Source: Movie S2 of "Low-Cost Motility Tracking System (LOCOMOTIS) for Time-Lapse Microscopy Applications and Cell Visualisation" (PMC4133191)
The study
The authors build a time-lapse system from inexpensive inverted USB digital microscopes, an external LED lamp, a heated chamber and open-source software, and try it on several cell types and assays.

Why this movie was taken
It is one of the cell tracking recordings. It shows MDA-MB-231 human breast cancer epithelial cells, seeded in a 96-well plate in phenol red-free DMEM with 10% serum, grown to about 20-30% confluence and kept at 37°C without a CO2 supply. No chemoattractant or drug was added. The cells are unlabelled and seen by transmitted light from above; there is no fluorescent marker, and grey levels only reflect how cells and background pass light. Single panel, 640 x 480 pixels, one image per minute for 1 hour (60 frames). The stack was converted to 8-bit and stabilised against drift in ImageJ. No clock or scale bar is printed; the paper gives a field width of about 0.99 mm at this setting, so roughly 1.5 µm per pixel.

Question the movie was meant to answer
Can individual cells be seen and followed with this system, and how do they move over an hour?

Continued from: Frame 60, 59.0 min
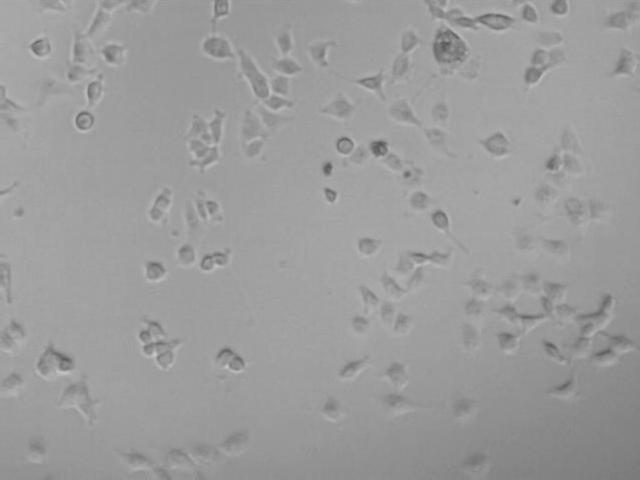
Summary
MDA-MB-231 cells crawl, in known biology, by coupling actin protrusion to integrin adhesion and pulling the rear in with myosin II. Over this hour the visible result was mainly shape change. Spread cells extended and withdrew processes while their bodies stayed near their starting places. The clearest step of crawling came from the spindle cell right of centre: its body edged some 12-19 µm away from its tail, mostly in the first 40 min, then the tail tip slid about 24 µm toward the body between 41 and 52 min and partly re-extended.

Division brought the largest changes. Six cells appeared to divide: by about 2, 5-6, 13, 32, 39 and 55 min. Three of them rounded up under observation and split some 18-30 min later, as adhesion loss, cortical tension and then RhoA-driven furrowing would predict. The lower-left group's process was lost at 24-33 min as one of these cells rounded. Daughters usually stayed round or lobed, probably blebbing, before re-attaching. Two other cells were rounded by 46 min and ended undivided.

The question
The movie answers this partly. Isolated cells can be seen and followed without labels: the long-tailed cell, the spindle cell and the divided pairs are recognisable throughout, and minute-by-minute images preserve identity through division. Tracking is less secure in crowded or faint groups, where boundaries merge.

Of 17 chosen isolated cells followed by image matching, the median net shift was about 5 µm, barely above the 2.5-3.5 µm apparent shift of fixed specks; the spindle and giant cells moved furthest, roughly 12-19 µm. Elsewhere, MDA-MB-231 cells had a median instantaneous speed of 0.57 µm/min (PMC4049640), but that counts path length rather than net shift, so the two are not directly comparable. Some displacement here was passive, as in rolling daughters or debris. Directional persistence remains undetermined, and stabilisation could hide any movement shared by the whole field.

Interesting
Daughters re-attached at different rates. Those of the central cluster flattened about 25 and 35 min after division and the right-of-centre pair by 26 min, all touching neighbours. The left isolated pair stayed compact for over 50 min; in the right one, a single daughter narrowed along a spread neighbour after about 40 min. Neighbour contact might help, but cell health or alkaline medium could matter too. The difference is clear but rests on few pairs, and its cause is a guess. Imaging many divisions with an actin and adhesion reporter, with and without CO2, would test this.

Divisions seemed frequent: six among roughly a hundred cells in an hour, against two or three expected if the population doubles in a day to a day and a half. Partial synchrony after seeding is possible, but chance is a serious alternative, so confidence is low. Counting mitoses over 24 hours after plating, with a cell-cycle reporter, would decide.

The giant granular cell pushed out a thin margin from about 11-14 min, which ruffled, withdrew and reappeared at different places to the end. I am fairly sure of this, but unsure whether it is a polyploid cell's lamella, blebs or an underlying neighbour. Nuclear and membrane dyes with confocal sections would separate these.

